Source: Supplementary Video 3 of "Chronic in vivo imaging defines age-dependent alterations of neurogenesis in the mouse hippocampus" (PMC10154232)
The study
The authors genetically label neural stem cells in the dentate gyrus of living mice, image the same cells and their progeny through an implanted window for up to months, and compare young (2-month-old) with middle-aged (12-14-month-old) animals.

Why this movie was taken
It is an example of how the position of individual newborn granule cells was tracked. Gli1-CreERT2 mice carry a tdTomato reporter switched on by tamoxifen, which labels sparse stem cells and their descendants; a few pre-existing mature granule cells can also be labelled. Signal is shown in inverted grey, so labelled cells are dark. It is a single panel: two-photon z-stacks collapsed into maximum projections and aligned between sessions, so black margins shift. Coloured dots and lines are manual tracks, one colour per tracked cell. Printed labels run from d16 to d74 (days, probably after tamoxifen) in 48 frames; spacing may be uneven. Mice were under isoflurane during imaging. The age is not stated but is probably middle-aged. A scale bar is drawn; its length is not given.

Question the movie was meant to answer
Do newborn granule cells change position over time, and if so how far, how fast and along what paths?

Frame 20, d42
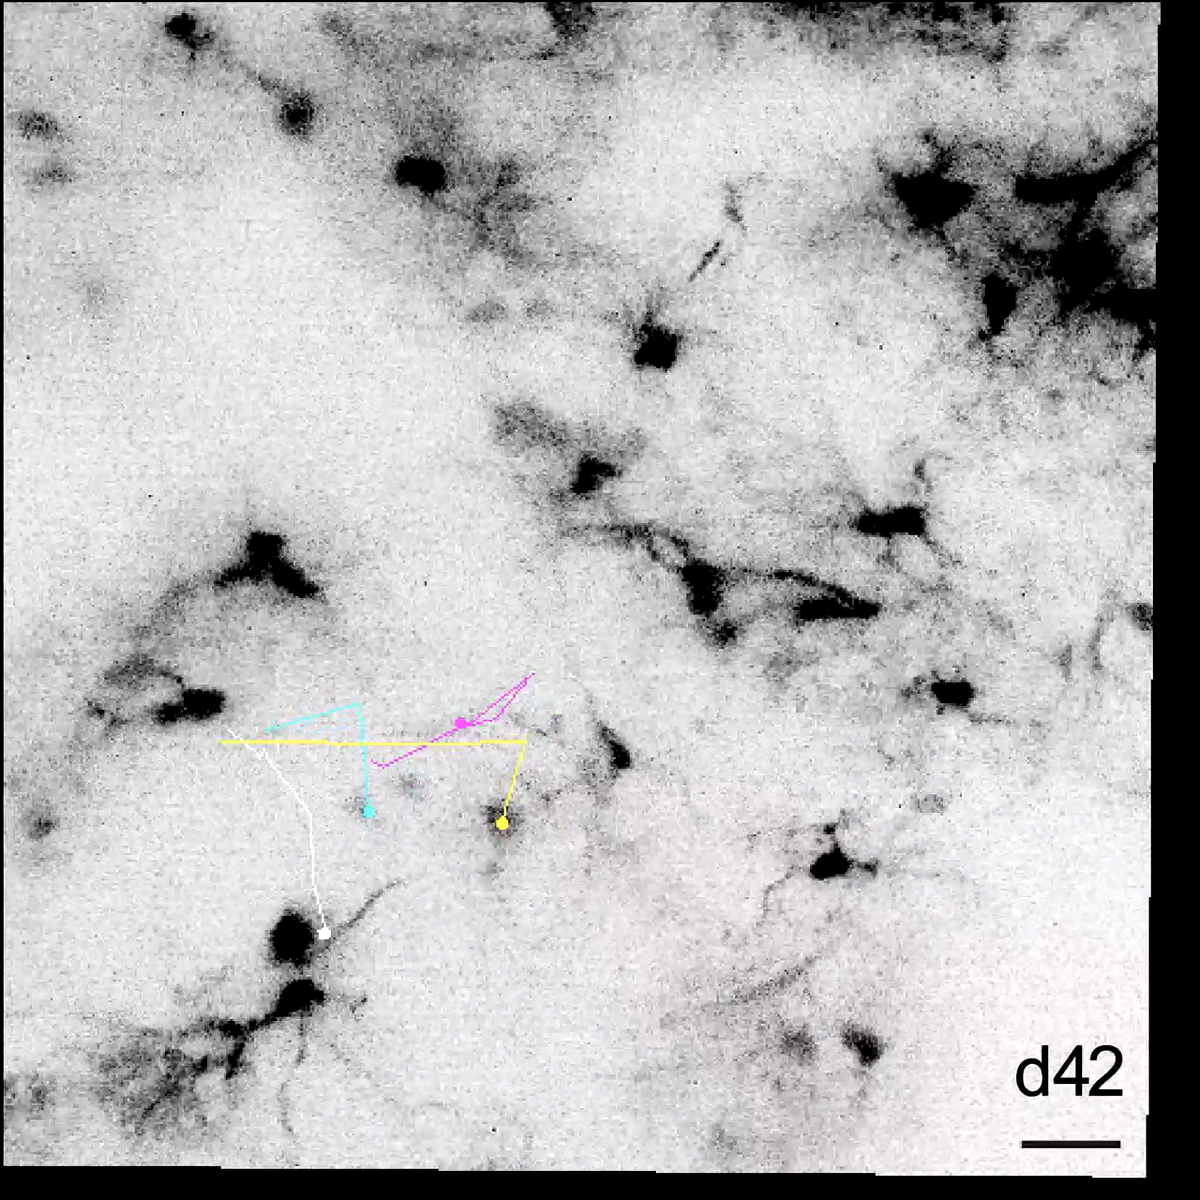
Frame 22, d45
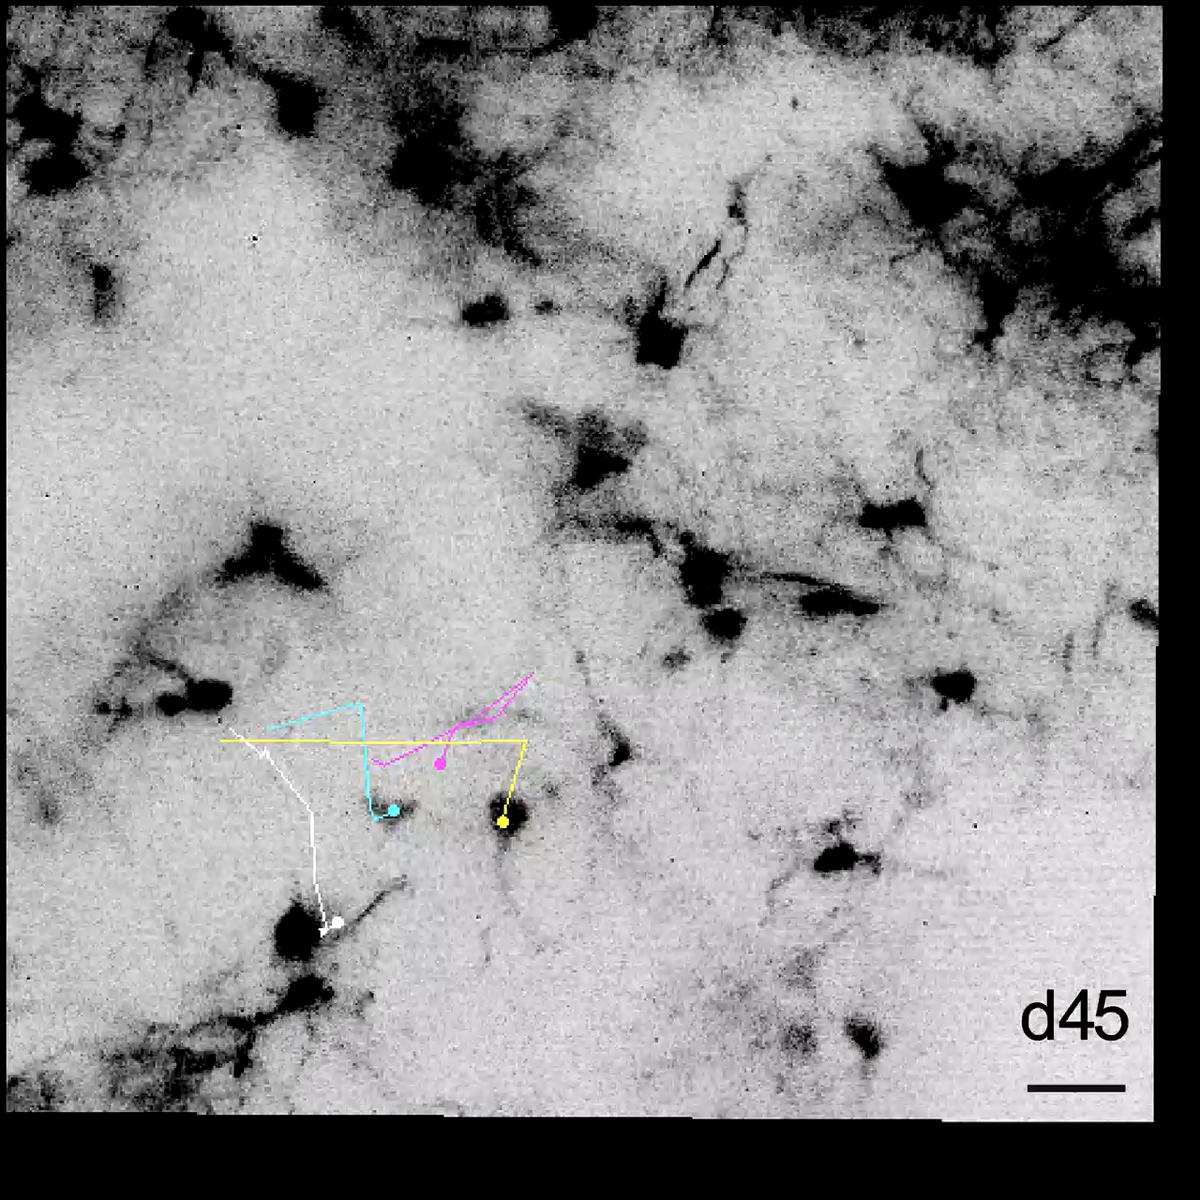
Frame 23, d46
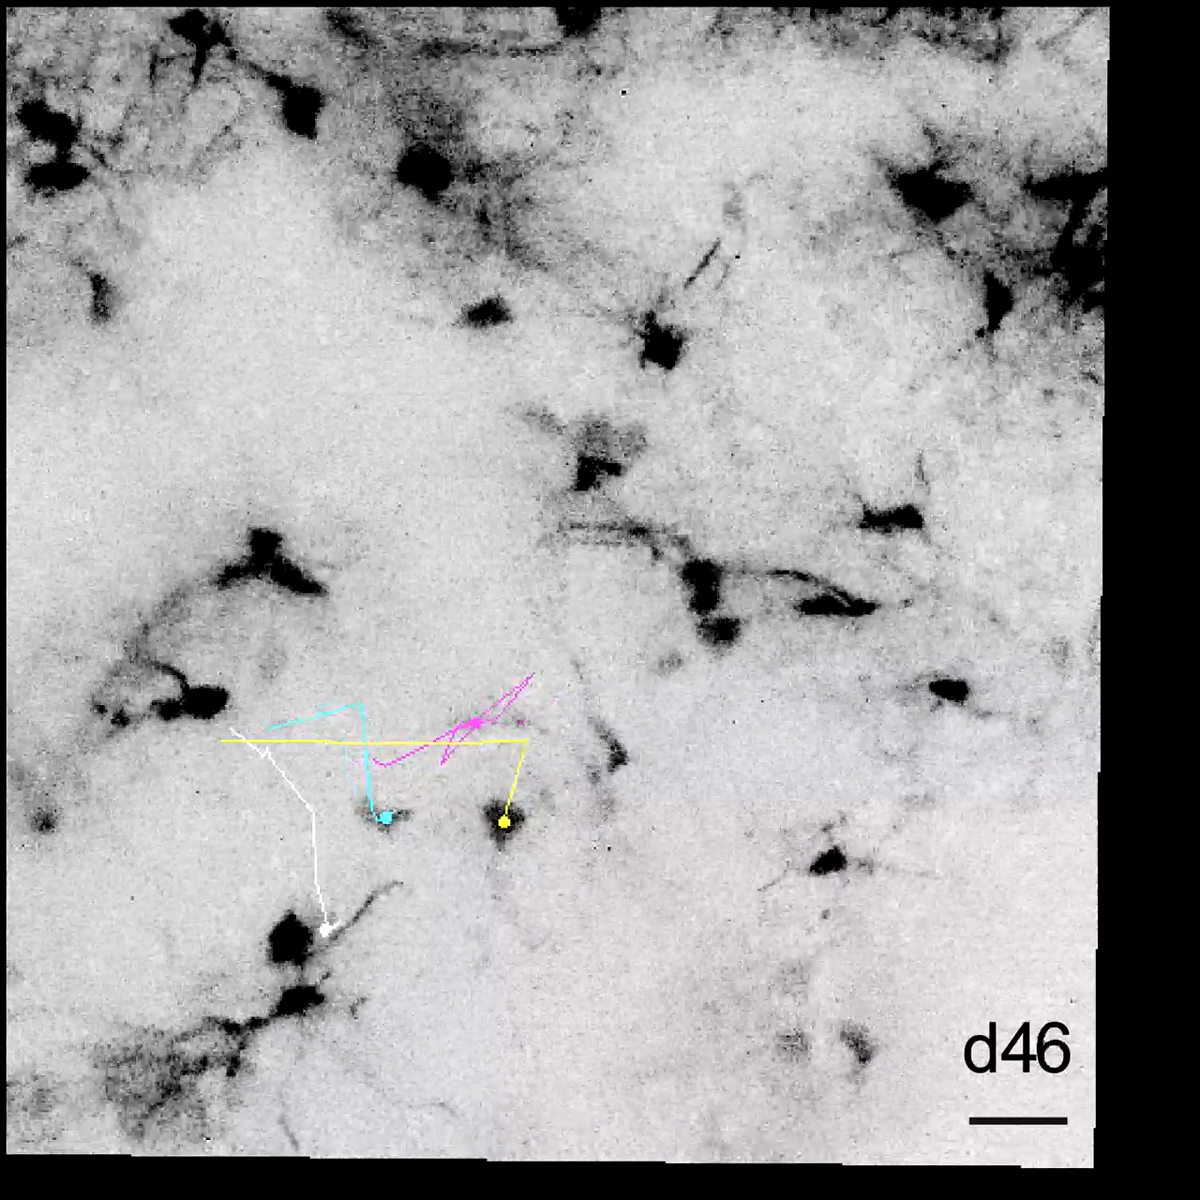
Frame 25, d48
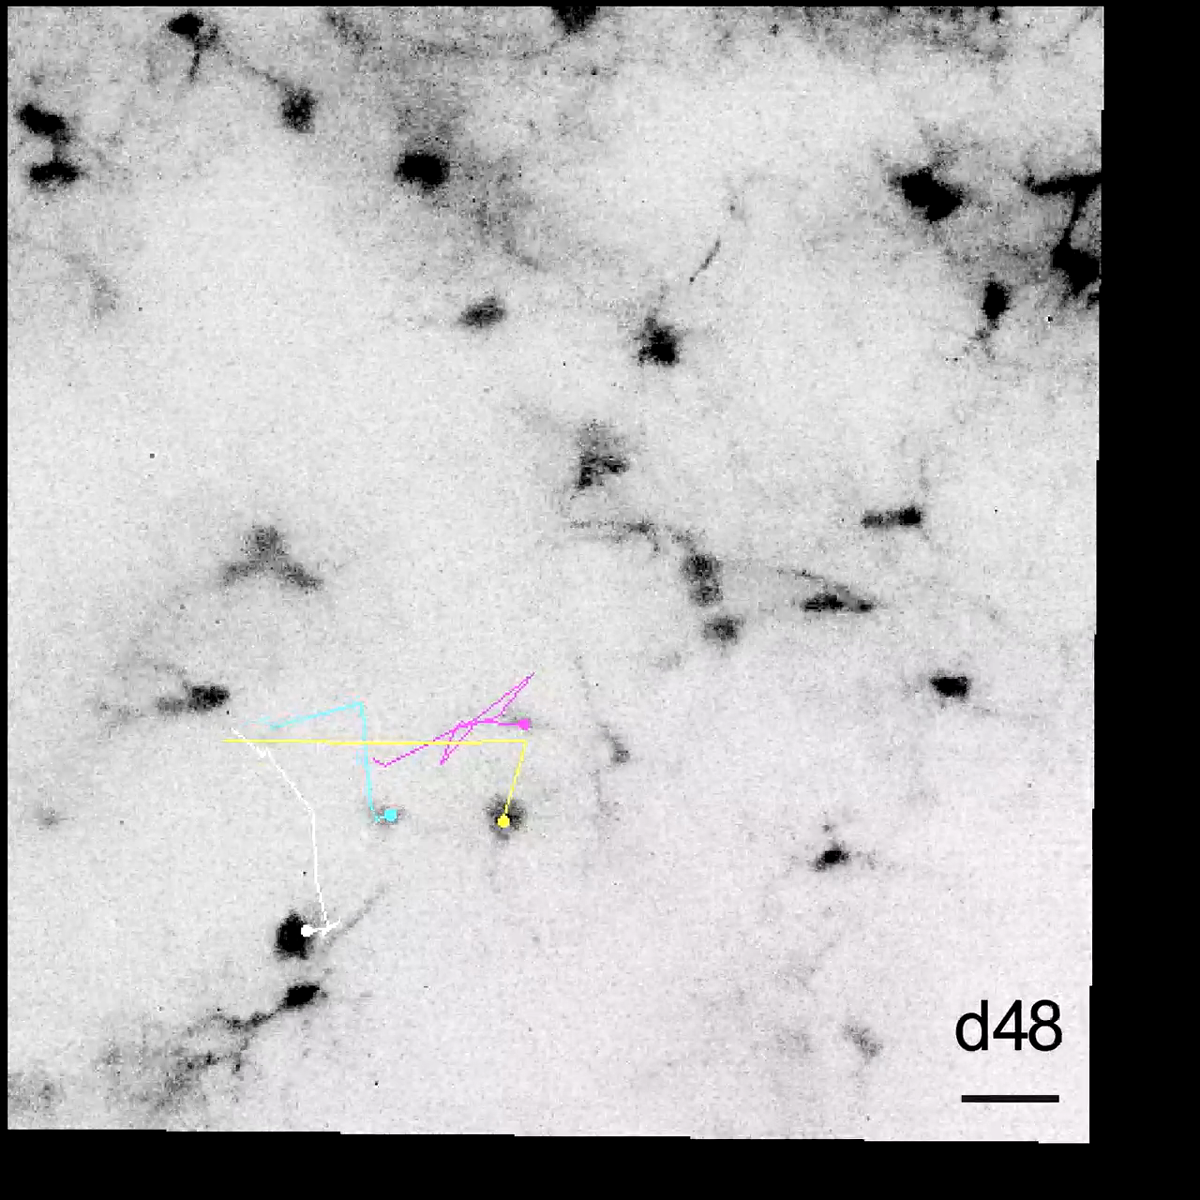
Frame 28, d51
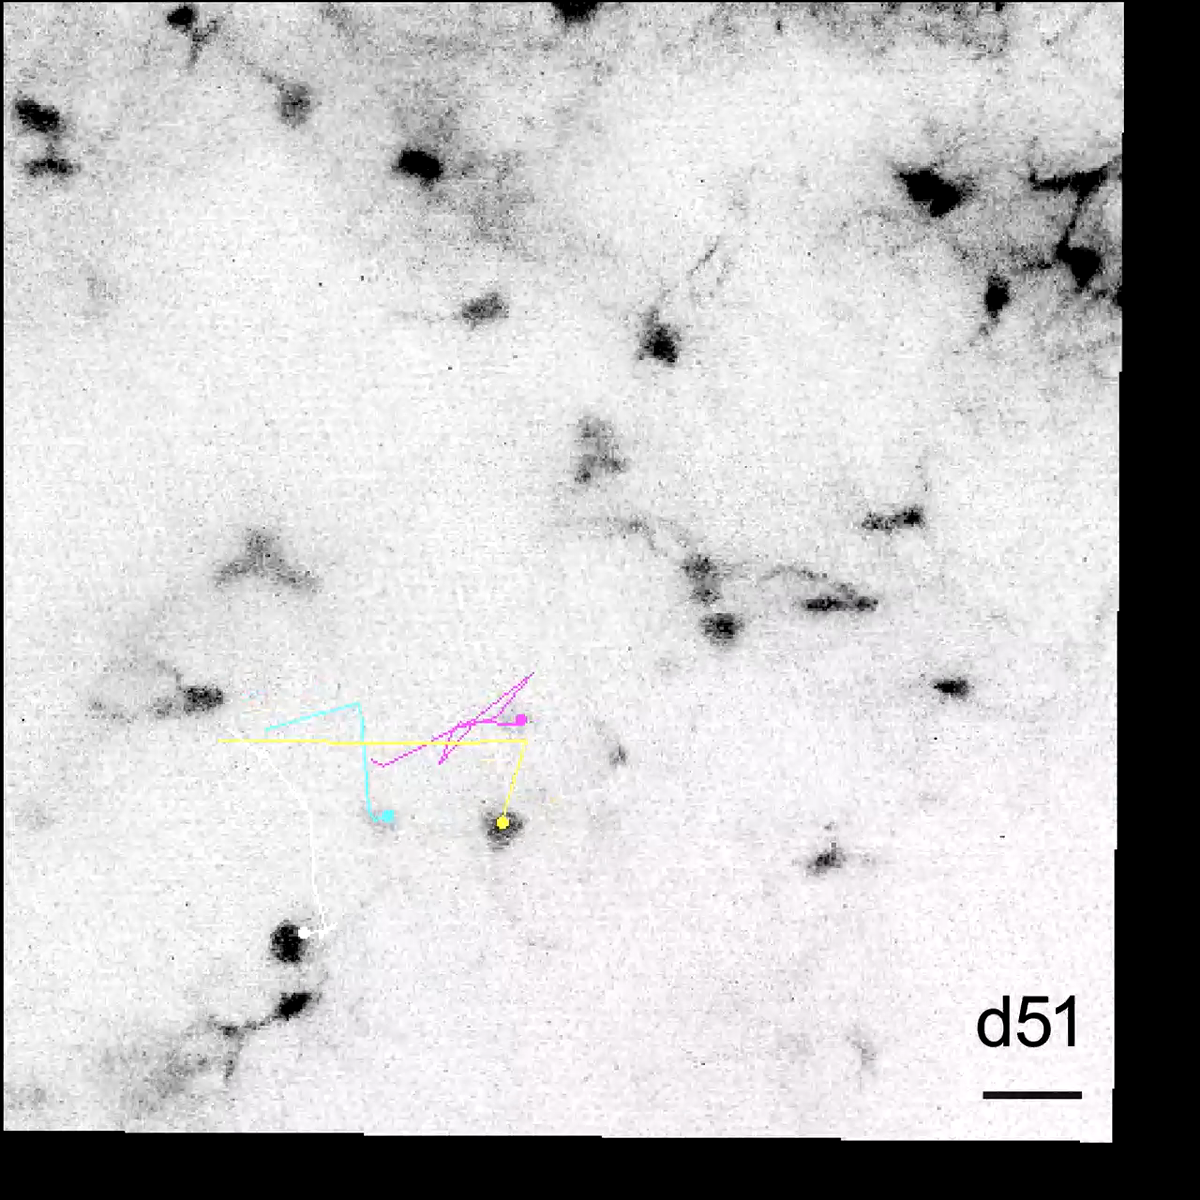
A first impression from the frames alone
Neurons that 'appear' at d58 were probably already parked in place, but dim, for more than two weeks. Seen: a pale body lies where one d58 soma later stands, in many sessions from d42 (d42, d46, d47, d49, d56). A diffuse profile, elongated at d37-d38, lies at the site of the other from about d39, again at d45 and d49. Both become clear at d58, darken to d70-d74 and bear dendrite-like processes. Tracked cells follow a similar order: the second cell stops at d32 and is distinct at d45, the sibling stops about d41-d45 and is distinct at d58, and the cell first tracked at d36 stops at d47 and is clear by d60. Inference: migrating cells may be weakly fluorescent and strengthen only about two weeks after settling, as the soma grows and accumulates reporter. This refines my earlier reading that a depth or detection change alone revealed them, although gain clearly changed at d58. It also means migration is being tracked in the phase when cells are hardest to match.

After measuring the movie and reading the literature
New neurons sit in place, faint, before brightening
In one imaged field, one of two named neurons that seem to pop into view on day 58 can be followed as a faint spot in the same place from day 42, the other only from about day 45, and much of the jump is a brighter picture that day; the paper's companion video already shows such a neuron starting faint.

Two tests this claim needs could not be run: single-plane depth, and birth date. Everything below comes from projections of one field.

The first reader proposed that neurons which 'appear' at d58 had already been in place, pale, for over two weeks. That holds for 1 of the 2 named somata. The soma between the contorted-process and compact cells is absent to d41, appears overnight at d42 as a pale oval, and stays within about a micrometre or two of its final site. It beats 17 of 18 empty sites at d42 and all 18 in each session from d43 to d57. A right-hand neighbour is reliable from d46, and the cell beside the yellow track is a separate soma from about d54.

For the tapered soma the early part fails. Its site shows a triangular body, a band, a wisp and a curved fibre on different days from d36 to d42, and a stable blob only from about d45.

Much of the d58 step looks technical. Three of the new cells rise 4.2-4.7-fold, but three of four older neighbours rise 2.7-3.7-fold. The fourth rose only 1.2-fold, which counts against a uniform gain change unless it was saturated. By d64-66 two of three usable cells are brighter than at d42-46 against all three references; the tapered one is clearly so against only one. The rise is not steady: raw signal of two cells fell between d45 and d57, and one reference shows the first cell falling relative to it at d47-54. A depth change may contribute.

The ordinary explanation (inference, about 75%) is that young granule cells arrive small and faint, then grow, fill with reporter and extend dendrites. The paper already shows this: Video 4, the same field, follows the yellow cell from a faint cloud at d32 to black by d58, its dark area about tripling from d35 (the adjacent cell is near saturation, so gain is weakly controlled). Extended Data Fig. 4d shows another cell, and Fig. 4e,g plots about 9 days of migration against 28-31 days to full soma size.

What remains new is small: dates and brightness for three untracked cells and the shared d58 step. A separate dim phase ending two weeks after settling is not established. The tracking worry is softened because cell identity came from full stacks. Searches found no direct report of reporter brightness by granule-cell age. I score this as a modest, ordinary correction to reading the movie.

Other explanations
1. Gain or display change alone at d58, about 5%. For: three of four older cells jump too. Against: A absent at d39-41 when references were strong; A and C higher against all three references by d64-66; the compact cell rose only x1.2.

2. Change in sampled depth or optical quality as the main cause, about 15%, and probably a contributor. For: fibre texture and lower cells fade d42-57; raw A and B dim; 5 um z-steps. Against: adjacent old and new cells change differently after d58, and dendrites extend. Cannot be excluded from projections.

3. Pale profiles are other structures (fibres, glial processes, passing cells), about 5% for all. Likely for B at d37-41 and possible for D before d53; unlikely for A and C after d46, which persist at one spot.

4. Late recombination or local birth at the site. Not favoured, not tested; no local mother cell was seen beside A.

5. Compression ghosting. Unlikely: the profiles precede the dark soma by many sessions.

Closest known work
PMC10154232 (source; opened, passages and figures): nearest. Same field and one of the same cells going pale to dark in Video 4; soma growth outlasting migration plotted. Left over: dates and brightness for three untracked cells (A-C), and the shared d58 step.
PMC5335612 (opened, passages): newborn granule cells imaged in slice culture; soma movement, dendrite growth, then stability. Viral label, no low-brightness phase in passages read.
PMC12776475 (opened, passages): longitudinal tdTomato lineage imaging of the dentate gyrus on fixed-depth projections; no brightness by cell age in passages read.
PMC5471439 (opened, passages): roughly 24 h lag from tamoxifen to reporter, too short to explain weeks.
PMC12447312 (review) could not be opened. Searches found no direct report of reporter brightness by granule-cell age; the search is limited to open papers.

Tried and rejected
Fixed positions after whole-field affine alignment misplaced B, D and some late frames; superseded by landmark-relative measurement. Three-landmark alignment left errors up to 18 px before d47; used for pictures only. A check returned nothing. Tracked cells could not be measured in the main movie (coloured dots, slip; the Y row in a check failed). A's drop at d70-74 is slip: raw frames show it dark. In Video 4, the D window at d32-45 gives stray peaks at varying positions, so only its d58-74 values mean anything. B's d37-41 profile as an early form of the soma: not proven.

